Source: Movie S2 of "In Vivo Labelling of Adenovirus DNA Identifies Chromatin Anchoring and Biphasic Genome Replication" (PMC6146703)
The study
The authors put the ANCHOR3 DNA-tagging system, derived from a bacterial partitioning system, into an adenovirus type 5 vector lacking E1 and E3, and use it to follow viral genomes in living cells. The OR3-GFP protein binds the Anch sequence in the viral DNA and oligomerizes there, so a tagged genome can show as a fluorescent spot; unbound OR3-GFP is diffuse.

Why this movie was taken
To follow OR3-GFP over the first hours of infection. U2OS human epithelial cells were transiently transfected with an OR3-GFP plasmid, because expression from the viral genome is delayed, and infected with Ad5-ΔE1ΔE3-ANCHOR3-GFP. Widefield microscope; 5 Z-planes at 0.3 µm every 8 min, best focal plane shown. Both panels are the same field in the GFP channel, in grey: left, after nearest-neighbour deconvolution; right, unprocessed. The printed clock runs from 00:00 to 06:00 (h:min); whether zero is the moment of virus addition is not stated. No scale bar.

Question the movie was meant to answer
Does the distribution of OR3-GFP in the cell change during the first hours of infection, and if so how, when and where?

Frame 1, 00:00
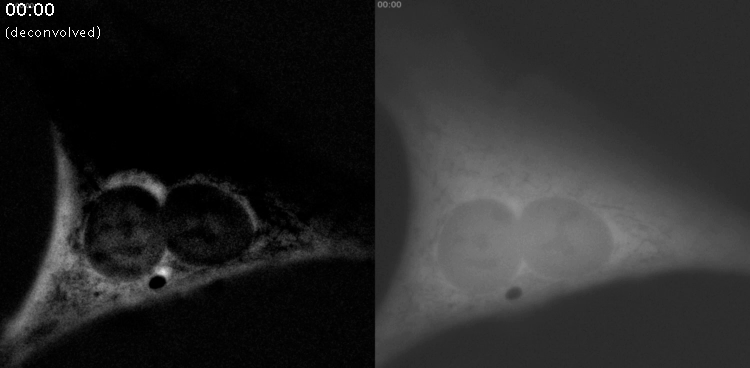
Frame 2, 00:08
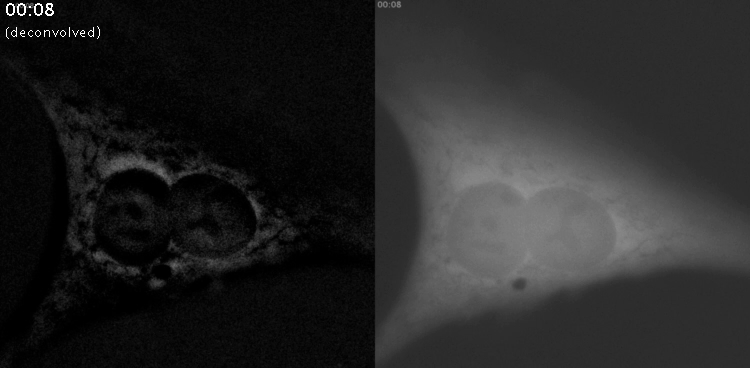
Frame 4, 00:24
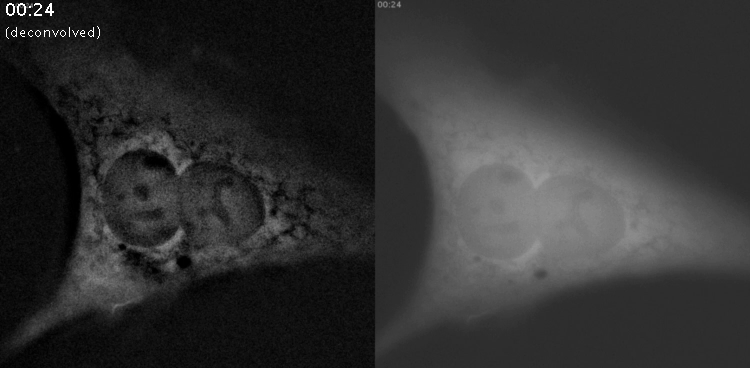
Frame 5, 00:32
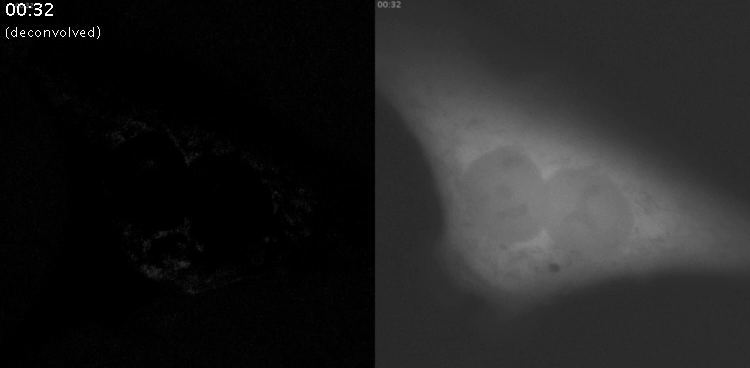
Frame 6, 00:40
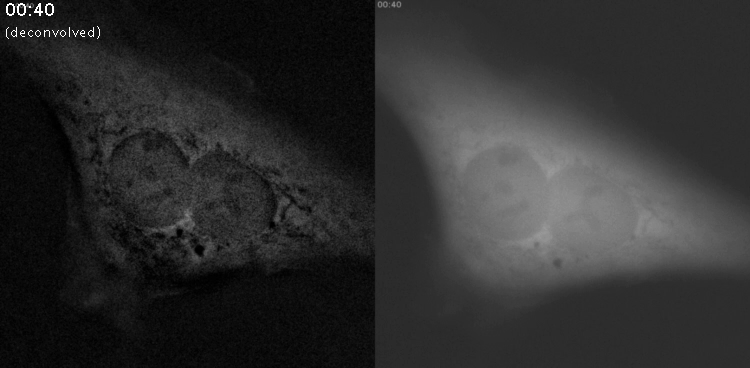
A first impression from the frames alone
Diffuse OR3-GFP shifts from partly excluded to slightly enriched in nuclei, beyond what the foci hold. Seen: both nuclei begin slightly dimmer than adjacent cytosol. The second later exceeds cytosol at its lower edge, the first becomes equal and then marginally brighter, and nucleoli stand out more deeply. The deeper nucleolar contrast argues that haze alone is not responsible. Inference: infection may raise pore permeability, or unbound protein may be retained inside by viral or host DNA. A few genomes seem too few to hold a diffuse pool. Slow equilibration and cell thickening are the rivals.

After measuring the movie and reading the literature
Two nuclei gain a cytoplasmic protein in sequence
In one two-nucleus cell given adenovirus, a fluorescent protein at first partly kept out of both nuclei evens out in one nucleus and about two hours later in the other; the authors already report this as a loss of the nuclear barrier, but several of their other infected cells still keep the protein out.

OR3-GFP is mainly cytoplasmic in uninfected cells. At the start of this movie it is partly excluded from both nuclei of a binucleate cell; by the end the exclusion is gone. That much of the first reader's observation holds, in 2 of 2 nuclei of a single cell.

The tests needed to assign a cause do not exist here: no mock time course, no inert co-marker, no photobleaching, and spots could not be timed reliably. Cause and route are therefore untested.

The cell retracts and thickens; its half-maximum area halves while total fluorescence stays flat. A raw difference between nucleus and cytosol ends near +20%, mostly thickness. After extrapolating each side to the envelope, the left nucleus goes from -20% to zero at about 3:36 and the right from -13% to zero at about 1:12, and a second version agrees. Enrichment is not secure: some quadrants of the right nucleus stay slightly negative until late. Nucleoli do not deepen.

The strongest evidence compares the nuclei at their shared border. Their ratio falls from 0.99 to 0.85 by 1:04 and recovers from 0.90 to 0.97 between 3:12 and 3:28, under every background, window and outline tried. Uniform haze should not do this (inference).

Infection is the likeliest cause, but generality is weak. Mock cells exclude the protein in 3 of 3 examples. Infected nuclei are brighter than cytosol in 2 of 2 interphase movies, one lacking Anch, which argues against retention on Anch DNA. Yet by eye 3 of 4 infected cells in Fig 1C, and the 24-hour cell in Fig 2A, still have dark nuclei with genomes inside; the fourth is near equal. Across shown infected interphase cells, 3 of 8 clearly lost exclusion. The barrier loss may be partial, transient or dose-dependent, or retraction stress may contribute in this cell.

The paper states the finding: spots were 'often preceded by a sudden influx', confirming barrier breakdown. Fig 2D marks it in this movie at 1h28' and 3h12', and the Discussion cites earlier adenovirus and parvovirus work. A review describes adenovirus displacing nucleoporins and raising permeability.

What remains new is small: about two hours separate the nuclei of one cell, suggesting a trigger local to each nucleus. Confocal time-lapse of mock and infected binucleate cells with an inert red protein of similar size would test it. The finding is real in this cell, overstated as enrichment, and already published.

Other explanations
A) Cell retraction, light stress or early death as the main cause of permeability: 0.15. For: area halves, retraction starts at frame 5, beside N2's fast episode; other infected cells keep exclusion. Against: N1's fast episode is about 2 h later; nucleoli and outlines persist. Not excluded.
B) Slow infection-independent equilibration (for example after failed division): 0.10. For: N1 drift; binucleate cell. Against: 3 of 3 mock cells exclude, though as snapshots; two nuclei in one cytoplasm differ by about 2 h.
C) Haze, focus or thickness only: 0.07. For: raw +0.2 is mostly dome; uneven quadrants; N2's outline fades early in the sequence, so relative focus may change. Against: detrended steps change in both nuclei and the shared-border ratio dips and recovers robustly.
D) Retention of unbound OR3-GFP by viral or host DNA: 0.03. Against: no secure excess here; Anch-less S1B also has a bright nucleus, although that virus carries GFP; genome-containing nuclei in Fig 1C and 2A stay dark.

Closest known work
Nearest: PMC6146703 (the source; passages and Figs 1-3 opened): same movie, same reading. What differs here is only measurement: fast episodes on a slower drift, equality rather than enrichment, and a count showing infected cells that keep exclusion.
PMC3814595 (opened, review): adenoviruses raise NPC permeability by displacing Nup214, Nup358 and Nup62, citing Strunze 2011, which I could not find or open. Same stage and mechanism; no single-nucleus timing in the passages read.
PMC8657697 (opened): HAdV5 infection lets 70 kDa dextran into nuclei (cytoplasm/nucleus ratio 1.25 to 1.03). Same direction; framed around progeny egress, semi-permeabilised cells.
PMC8826800 (opened): capsid disruption and genome release at the NPC; no diffuse-reporter influx in the passages read.
PMC4962089 (abstract only): spontaneous ruptures in lamin-deficient cells.

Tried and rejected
Focus counts to time genomes against influx: early texture gives false positives, so order is untested. Automatic mask in S1B leaked into cytosol, replaced by hand boxes. One S1C cytosol box fell on background (value 9), inflating its mean N/C to 2.1; I use the brightest box. Mock S1A has uneven illumination, so 0.8 is approximate. Raw inside-outside difference: confounded by the dome. Deeper nucleoli: not seen. My earlier statement that Fig 1C infected cells have stronger nuclear signal: wrong on closer view. Search for the Strunze paper itself: not found.

